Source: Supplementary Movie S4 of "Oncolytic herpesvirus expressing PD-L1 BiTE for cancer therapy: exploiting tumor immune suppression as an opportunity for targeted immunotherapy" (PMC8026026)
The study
The authors arm an oncolytic herpes simplex virus-1 (oHSV-1, G207 backbone) with a bispecific T cell engager (BiTE), a secreted protein designed to bind PD-L1 on one cell and CD3 on T cells, and test it on human cells in culture.

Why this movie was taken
It is one of four conditions (uninfected, parental virus, scFv BiTE virus, nanobody BiTE virus); this one is the nanobody (NB) BiTE virus, MOI 1. DLD-1 human colorectal carcinoma cells (unlabelled, brightfield), M2-like macrophages derived from human blood monocytes (red, CellTrace Far-Red) and autologous CD3+ T cells (blue, CellTrace Violet; added 3 h after infection). Green is NucView 530, a caspase-3 substrate reporting apoptosis; the virus's EGFP is not shown. Single panel, 10x widefield, stated as every 15 min for four days; 236 frames would cover only about 59 h, so exact timing is unsure. No clock; scale bar unlabelled (1 mm in the related figure legend, doubtful for the cell sizes seen).

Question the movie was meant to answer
What happens over time to each of the three cell types, and does caspase-3 signal change, and if so when and where?

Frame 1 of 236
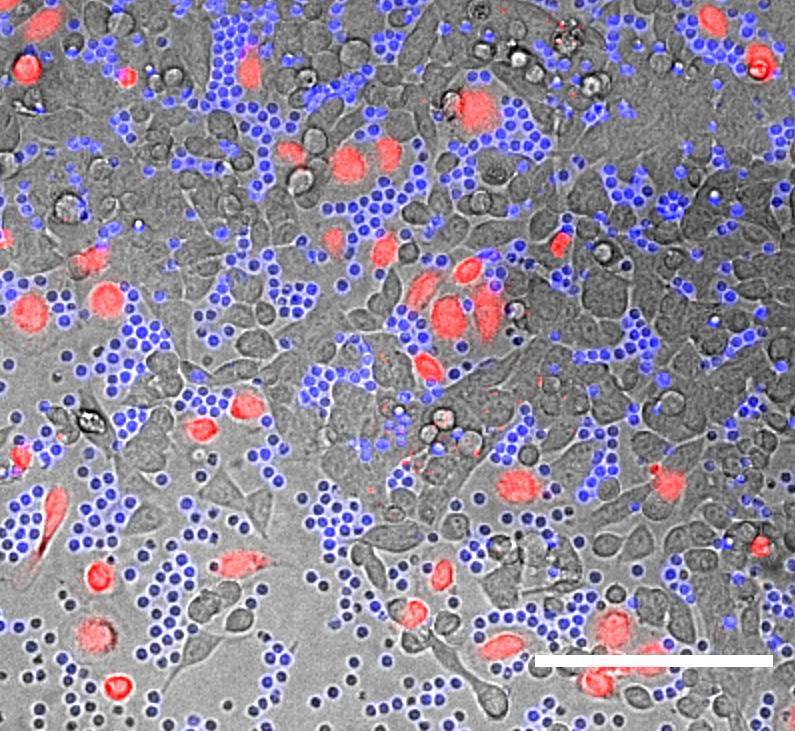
Three human cell types share this dish. DLD-1 carcinoma cells form an incomplete epithelial sheet, flat and joined in places, with open ground toward the lower left. Among them sit M2-like macrophages, large and rounded or drawn out into spindles, and many small T cells from the same donor. The G207-derived virus should replicate in the tumour cells, eventually lysing them, while making them secrete the nanobody BiTE. By gripping PD-L1 on a target and CD3 on a T cell, the BiTE should trigger the T cell receptor complex whatever the T cell's own specificity, leading to release of perforin and granzymes and caspase-3 activation in the target. PD-L1 is commonly carried by both tumour cells and M2-like macrophages, so the test is which of them die, and when.

For now the system looks unengaged. T cells are small, round and separate, packed into the gaps between tumour cells as though they had simply settled there; some touch macrophages, but contact alone does not show a synapse. Macrophages are intact and strongly labelled, and no clear NucView signal marks apoptosis. Scattered rounded, refractile cells may be dividing, loosely attached or already dying, so they are not evidence of viral damage. Little BiTE has probably accumulated yet.

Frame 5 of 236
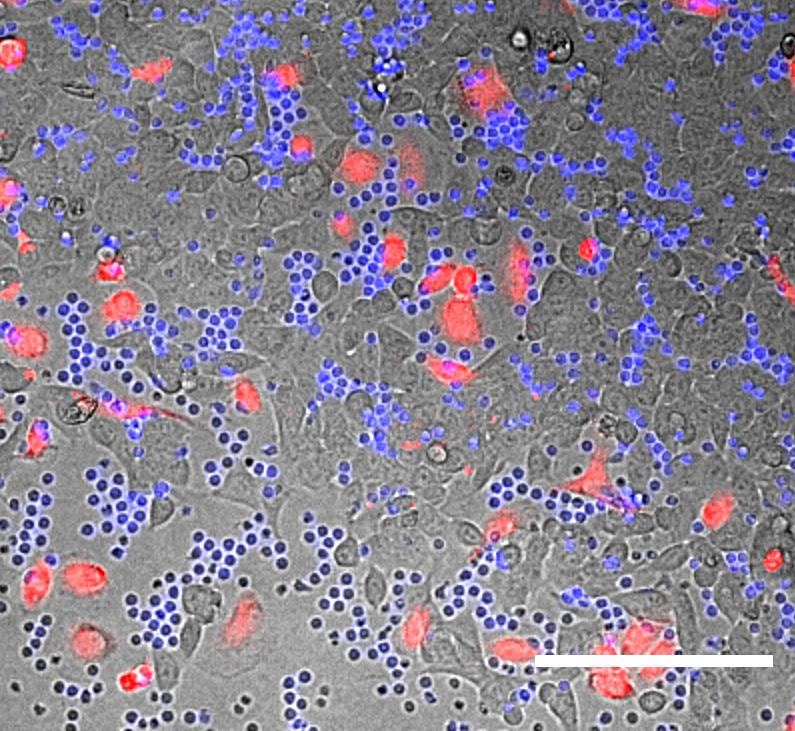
The culture is settling and spreading rather than dying. The DLD-1 cells have flattened and closed many of the gaps between them, and fewer stand up as rounded, refractile cells. This suggests that much of the early rounding was incomplete attachment or division, although some of those cells may simply have drifted off. Viral damage is not yet apparent.

Macrophages change most. They stay strongly labelled while crawling and remodelling: in the central group, one oval cell moves against its larger neighbour, another spreads thin and then elongates beside a row of T cells, and elsewhere one extends pointed processes. This is probably ordinary surface exploration. Several now overlap T cells, but widefield imaging cannot separate a T cell lying on a macrophage from one engulfed by it.

T cells shift among loose rafts and chains, partly perhaps displaced by the spreading tumour cells. They remain small and round, without widespread tight clustering on targets. With no clear NucView signal, BiTE-driven killing is not evident.

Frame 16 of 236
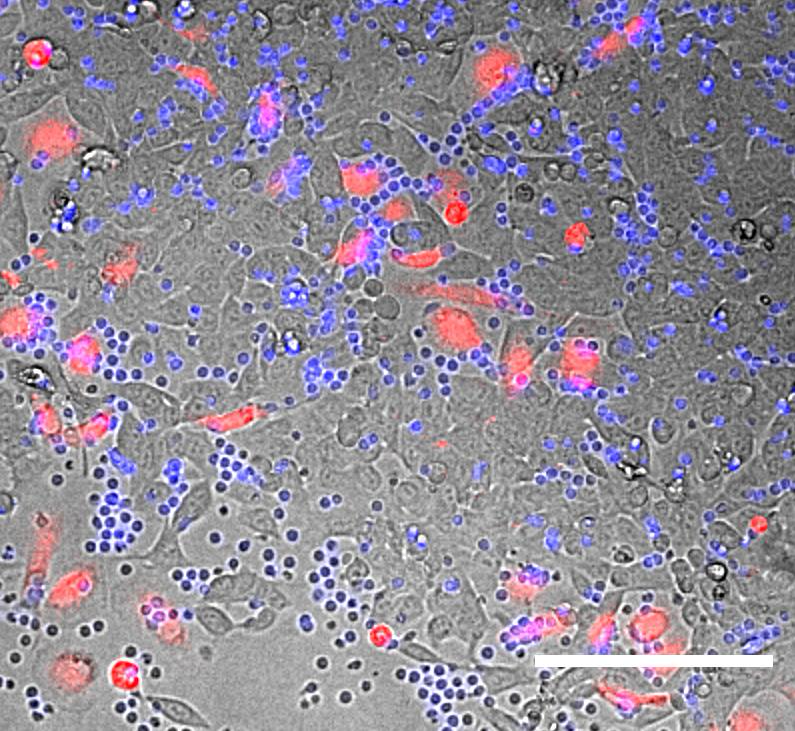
T cells are increasingly associating with macrophages, while tumour cells still show no widespread viral damage. More macrophages now have T cells overlapping or crowding their bodies, at the sheet's left side, centre and lower edge. One macrophage crawls up toward the central group and arrives with T cells over it. These contacts could be early BiTE-bridged synapses, but a crawling macrophage also sweeps up loosely settled T cells, and the donor's own adhesion molecules could hold them. Most T cells remain small and round; a few tighter clumps may signal activation or include dying cells.

Macrophages are very motile: one leaves the central group, crawls away and rounds up beside a spread neighbour, while another spreads broadly, then lengthens. Several others are now compact and bright. Rounding could mean retraction or early injury, but without clear NucView signal it does not show apoptosis.

DLD-1 cells remain flat and joined, with thin processes reaching into the open ground, so lytic infection is not yet evident.

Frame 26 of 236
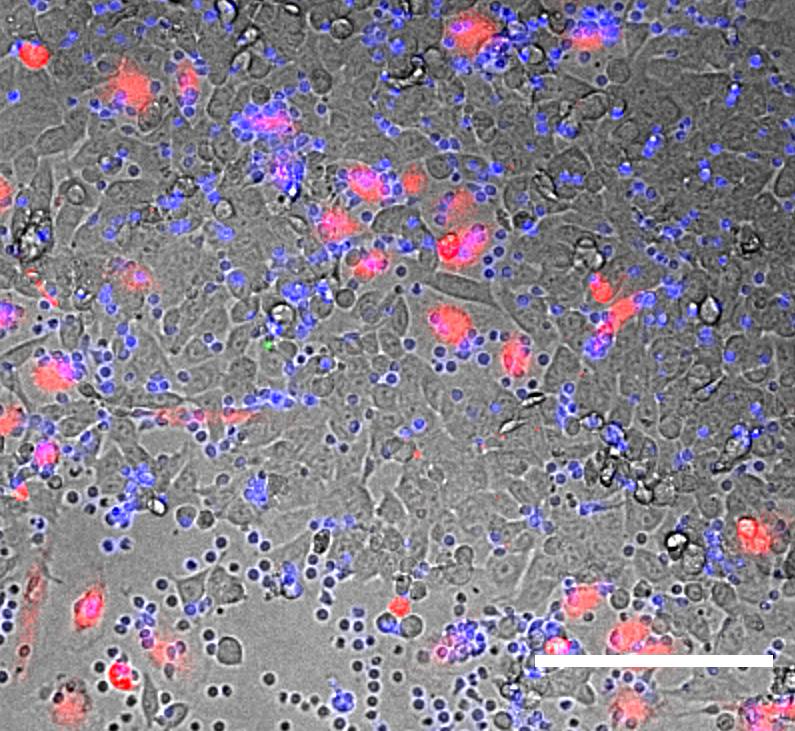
T cells are passing from loose settling to tighter clustering, the first pattern here that fits activation. The flat rafts in the open ground partly break up while compact, irregular clumps form at the sheet's edge and around macrophages, most clearly on one near the lower edge and on the upper pair. BiTE bridging of CD3 to PD-L1 could drive this, but adhesion between activated T cells or gathering by moving macrophages remains possible.

Macrophages stay intact and motile despite this contact. In the central group, a compact cell briefly joins a spindle-shaped neighbour and later lies against a spread one, still strongly labelled; its rounding therefore did not mean prompt death.

A tiny NucView signal now appears beside a T cell clump and a rounded, unlabelled cell left of centre. It may be the first caspase-3 activity, but its owner is unclear and one speck is not a wave of killing. DLD-1 cells remain mostly joined; more rounded cells along the lower margin could be dividing, detaching or showing early infection.

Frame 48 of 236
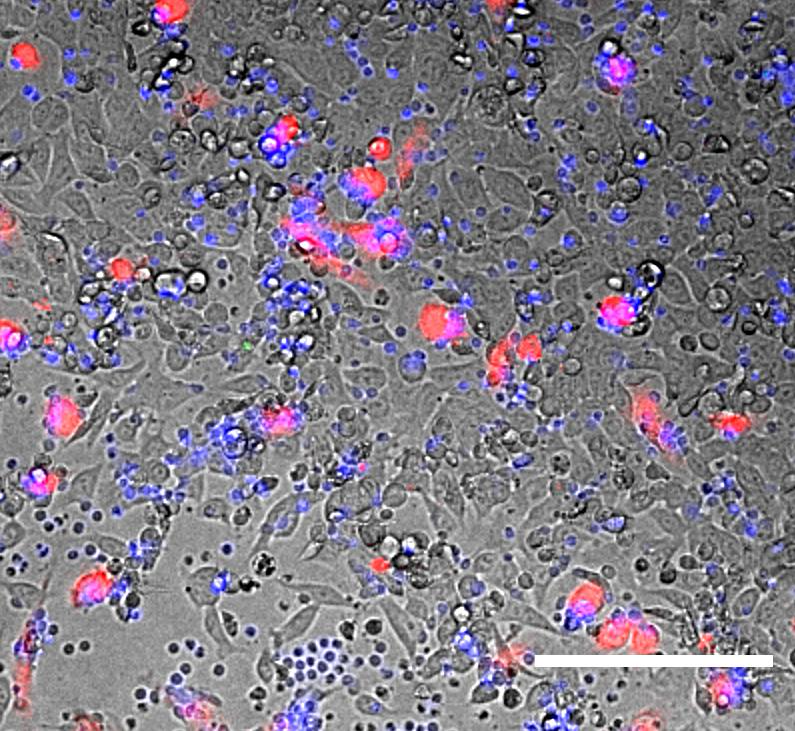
The tumour sheet now shows its first broad damage. Flat DLD-1 cells give way to rounded, dark or refractile ones, gradually at first and more obviously in the later part of the interval, while cells along the lower edge become spindly and gaps open between them. Viral remodelling of the cytoskeleton could round infected cells, but in the parental-virus movie rounded cells do not increase over the same frames, so BiTE-directed T cell attack probably adds to the damage or drives it.

Caspase-3 does not follow this spread: the single NucView speck brightens, wanders by about a macrophage's width and back, as if carried on a motile or loosely held cell, then fades with no wave behind it. HSV-1 is known to restrain apoptosis (PMC3185536), so early injury may be largely caspase-3-independent, or activation may lag behind rounding.

T cells form denser clumps with rounded tumour cells and macrophages, consistent with local BiTE engagement, whereas those on open ground gather in a raft yet stay round and separate. Central macrophages converge, compact under T cells beside refractile bodies, perhaps dying cells being engulfed, then spread again. Several remain strongly labelled and motile, so contact has not yet meant widespread macrophage death.

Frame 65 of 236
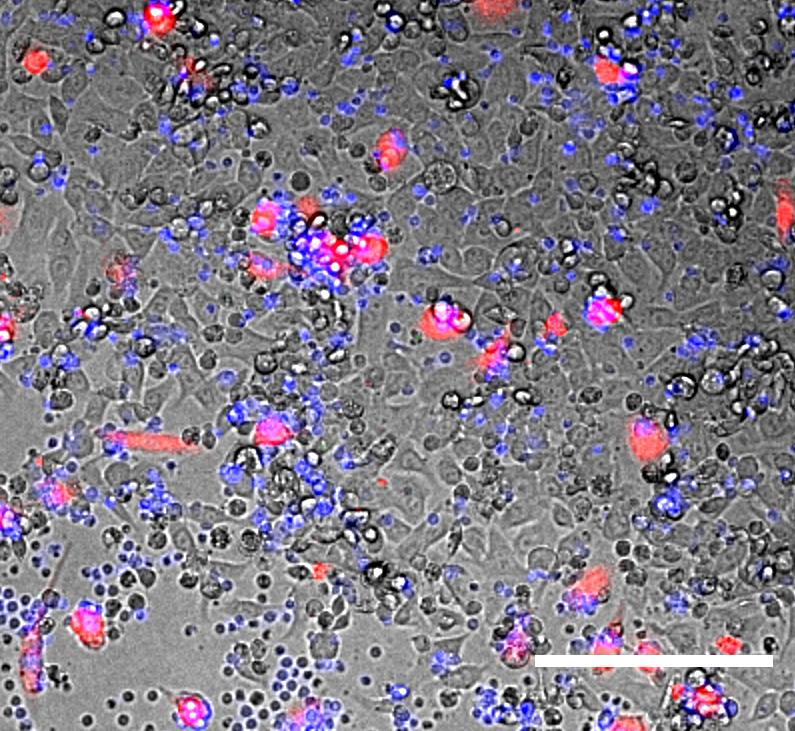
T cell engagement is now concentrating on macrophages, which still survive it. The central macrophages and T cells, two groups at first, merge into one dense, refractile clump and stay together. One neighbouring macrophage reaches a long process to the clump and then withdraws it, so it is still actively crawling. Another, to the left, stretches into a spindle. T cell label now overlaps nearly half of the macrophage area, against about a tenth in the parental-virus movie, so ordinary adhesion and scavenging probably do not suffice and BiTE bridging of CD3 to macrophage PD-L1 is the likeliest cause. Bright round bodies carrying T cell label sit on or inside the macrophage right of the clump; they may be attached attackers or engulfed T cells.

DLD-1 damage advances unevenly: spindly cells at the lower margin mostly shorten or round up, and dark, grainy cells accumulate, while flat, joined cells persist centrally. Rounding outpaces that under parental virus, so infection and T cell attack probably act together.

The lone NucView speck fades out around midway and none clearly replaces it, so caspase-3 activation still lags behind both clustering and rounding. T cells on open ground remain round and separate, suggesting that clustering depends on contact with other cells.

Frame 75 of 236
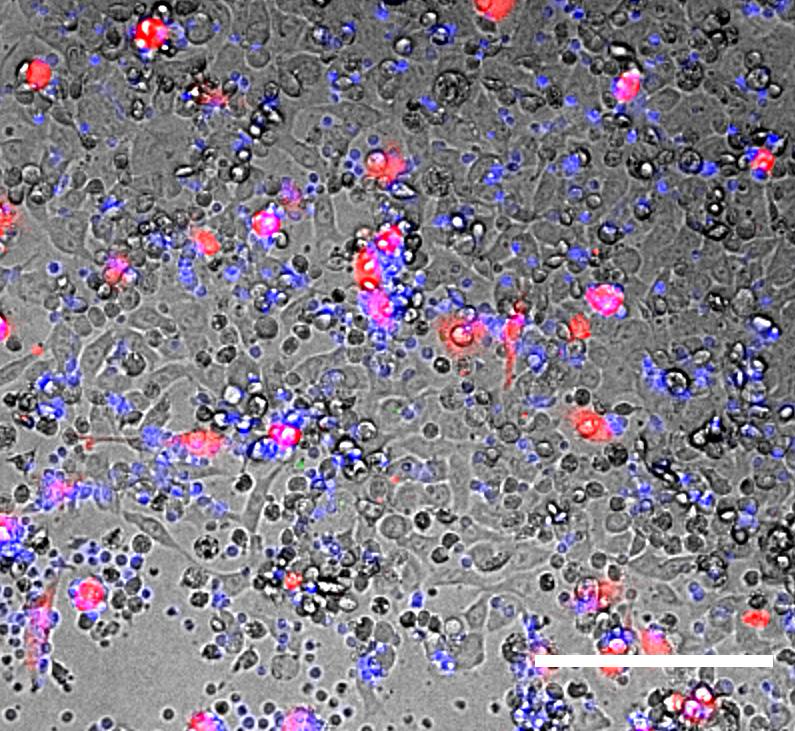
Macrophages stay alive and mobile inside lasting T cell contacts. The central clump holds together but continually reshapes, stretching out and re-compacting before ending as an upright column of several strongly labelled macrophages flanked by T cells. A macrophage above it briefly bridges to the clump. To the left, the spindle-shaped macrophage shortens and advances into another T cell cluster, trailing a long, thin process. BiTE bridging could stabilise these contacts, but macrophage crawling also brings cells together.

The bright bodies on the macrophage right of the clump soon leave it, so they were probably attached rather than engulfed. A different round body later lies within its outline, perhaps taken up.

The lower open-ground T cell raft largely disperses while clumps become denser along the sheet's edge; T cells may be migrating or drifting there. Rounded tumour cells accumulate at this margin, although flat neighbours persist. Only faint, scattered NucView specks appear late near the left-hand cluster, with no clear owner, so widespread caspase-3 activation remains absent.

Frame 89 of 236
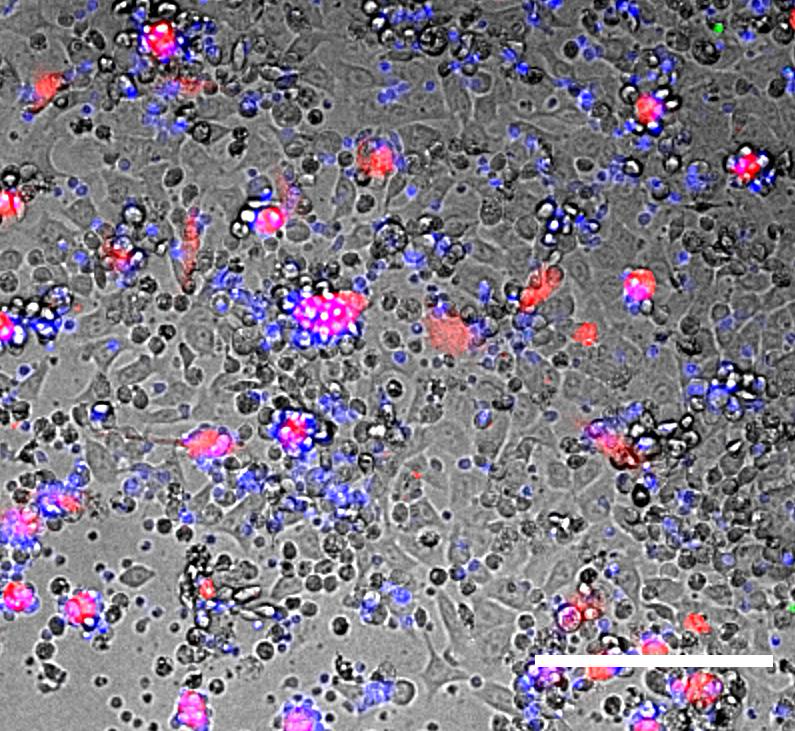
T cells are now covering macrophages rather than merely touching them, the clearest pattern so far consistent with BiTE engagement. The central column contracts into a compact mass studded with T cells, then slides toward the left-hand cluster and broadens without breaking apart. T cells also encircle the macrophage in that cluster and others near the right edge, while a long macrophage at the lower left rounds up and stays compact with T cells around it. CD3–PD-L1 bridging probably stabilises these rosettes: under parental virus, macrophages at the same stage remain mostly spread and uncoated. Compaction may reflect T cell attack, yet strong label and continued movement argue against prompt lysis. Macrophages with fewer T cells still spread or elongate, including the one right of the clump.

DLD-1 cells continue to round up and turn grainy, with flat survivors between them. More than twice as many are rounded as under parental virus, so uneven T cell attack probably adds to infection. The earlier NucView specks fade and only isolated ones appear near the upper right and right edge, away from the main clumps, so engagement still precedes any visible caspase-3 wave.

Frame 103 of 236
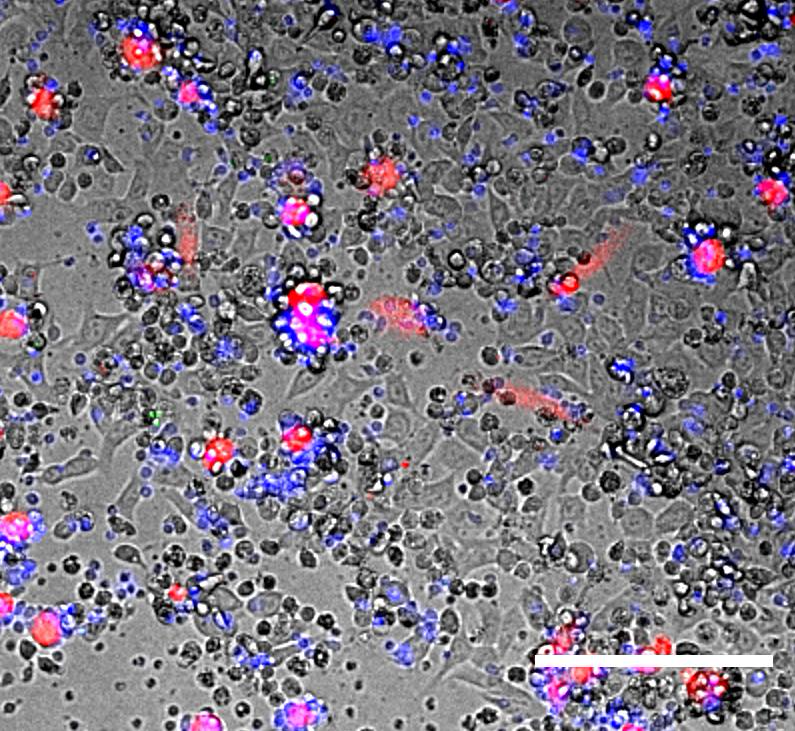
T cells are still recruiting onto macrophages, but engagement remains reversible and not visibly lethal. Right of centre, a macrophage with some T cells at its border crawls first toward the sheet's upper edge, then turns toward the right; its T cell cover increases early and is carried along through both legs, as expected if BiTE bridging holds arriving cells. By contrast, a macrophage beside the large T cell clump at the right stretches into a spindle and crawls away, so contact does not always trap or kill.

The central clump stays dense and strongly labelled; its spread neighbour reaches it, then withdraws. Between these groups, a small labelled body joins an elongating macrophage, which ends with a bright round body at one tip. That could be uptake of a dying cell or fragment, or just two macrophages overlapping.

DLD-1 cells keep rounding and becoming grainy, and gaps widen at the left, while flat cells persist at the upper right. NucView marks only tiny, scattered specks, one among grainy cells left of centre, so damage still outpaces visible caspase-3 activation.

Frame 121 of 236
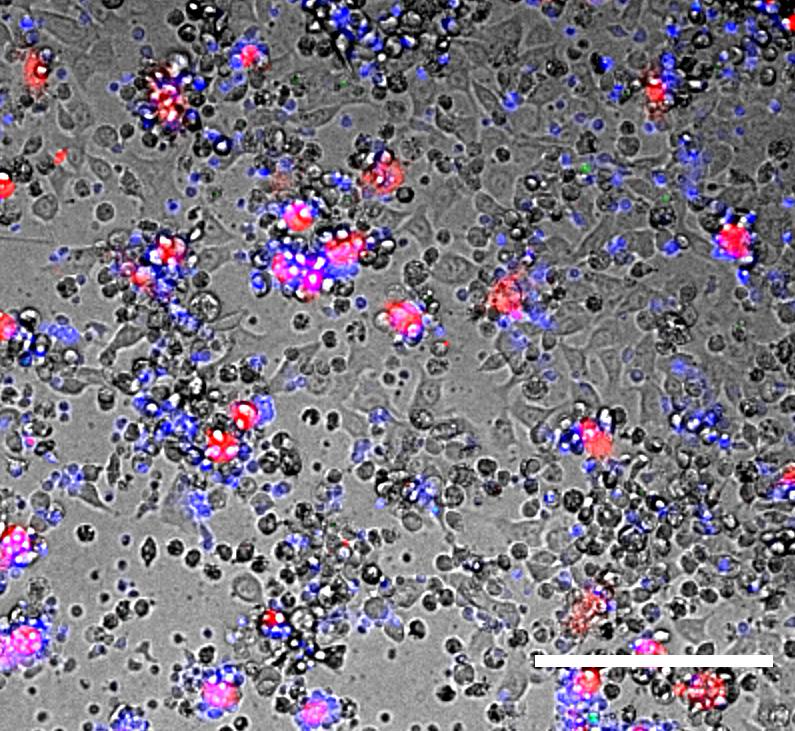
Macrophages are giving up their crawling shapes and rounding up under T cells, so engagement now reaches cells that had stayed free. The central clump's spread neighbour compacts early, then gains T cells. The spindle nearest the right-hand T cell clump shortens, rounds up midway and becomes covered, while the one above it stays elongated until late before compacting among T cells. The left spindle joins its adjoining cluster. BiTE bridging would explain the covering, but not necessarily the rounding: in the parental-virus movie macrophages also start rounding up around now with few T cells on them, so infection or stress of the culture probably contributes.

Contact still does not immobilise them: the central clump stretches into two lobes and broadens, and the lower pair meet, separate and meet again. The upper-left macrophage's label becomes patchy among refractile bodies, perhaps early injury or just overlying cells.

Rounded, grainy DLD-1 cells accumulate, while flat survivors persist centrally and at the upper right. NucView still marks only isolated specks, one overlapping T cell label near the lower-right cluster, so macrophage rounding is not matched by visible caspase-3 activation.

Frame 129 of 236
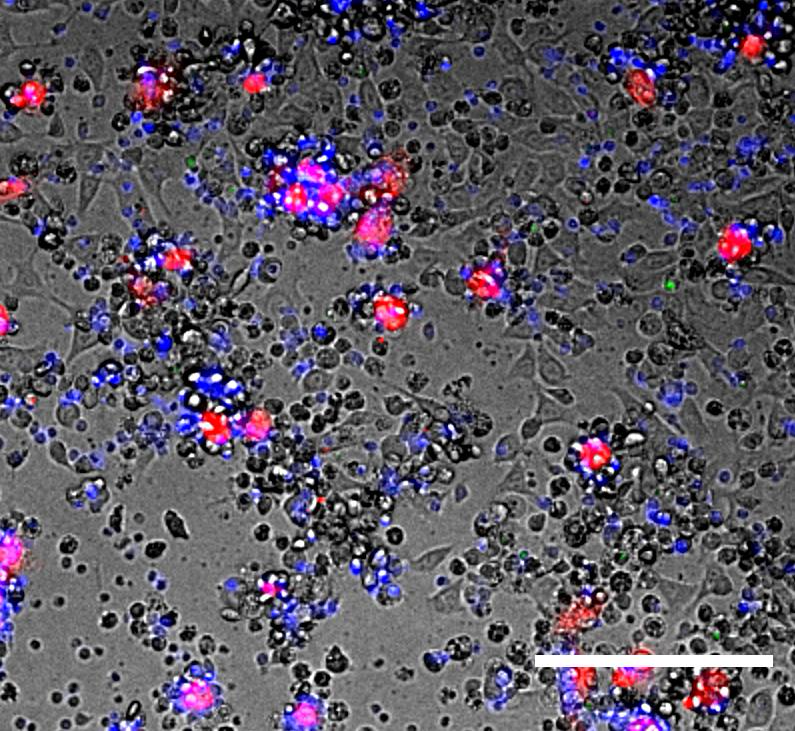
Macrophage–T cell clusters are now joining into larger aggregates. The central clump shifts up toward two neighbouring macrophages while T cells and refractile cells fill the space between. By the later part of the interval they form one continuous mass, with one macrophage then bulging from its lower side. BiTE bridging could make T cells the glue between several PD-L1-bearing macrophages, but adhesion among activated T cells would do the same.

In the lower-left cluster, loosely spread T cells gather into a tight, refractile clump against the macrophage pair, which fuses in outline and then separates again. The spread macrophage right of centre compacts, briefly elongates, then rounds up among T cells, so even retraction is reversible. Macrophages remain strongly labelled.

Rounded DLD-1 cells collect in a loose pile below centre as bare ground opens above it, suggesting they have lost their grip on the dish; flat cells survive toward the right. One brighter NucView speck appears late near the right-hand macrophage but not on it, so caspase-3 activation remains sparse and unmatched to the clusters.

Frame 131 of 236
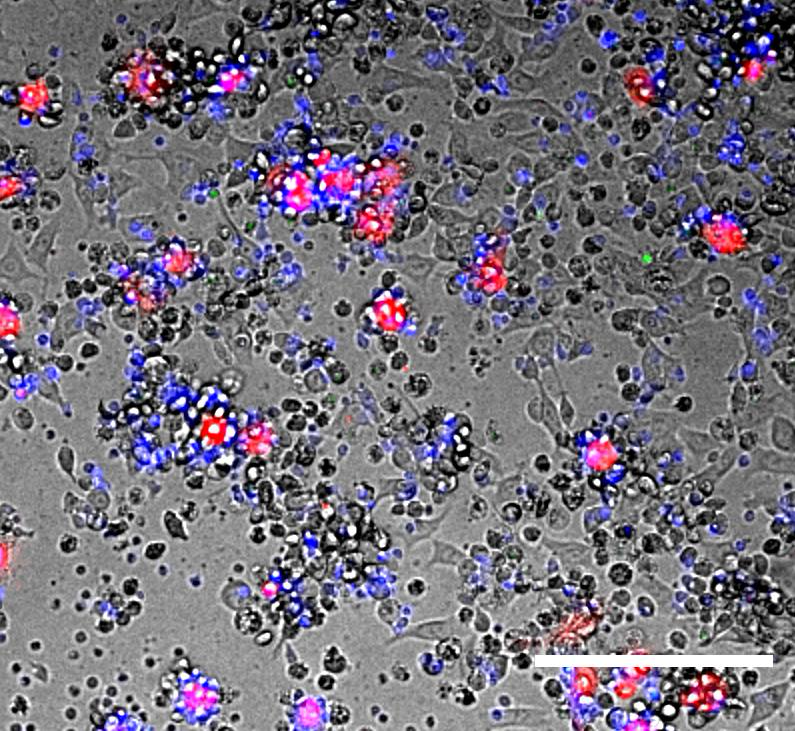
Attached and loose cells now behave differently, showing how much of the tumour sheet has lost its grip. Rounded, grainy DLD-1 cells and loose T cells rearrange within two frames: bare ground opens at left centre, while the pile below centre regroups. Flat DLD-1 cells nearby hold their places. T cell attack on top of infection probably loosened the rounded cells, since under parental virus the sheet is still mostly flat and attached now; medium currents or the pull of crawling macrophages and T cells could then move them.

The central macrophages keep their shared aggregate but pack more closely side by side, as T cells above them partly spread out. Beside the lower-left pair, the tight T cell clump opens into a broader mass with refractile cells, so this clustering is also reversible. A small macrophage at the upper left moves closer to its patchy neighbour and gains overlapping T cells, consistent with continued recruitment.

The brighter NucView speck drifts away from the right-hand macrophage, suggesting a loose cell or fragment. Macrophages remain strongly labelled without a caspase-3 wave.

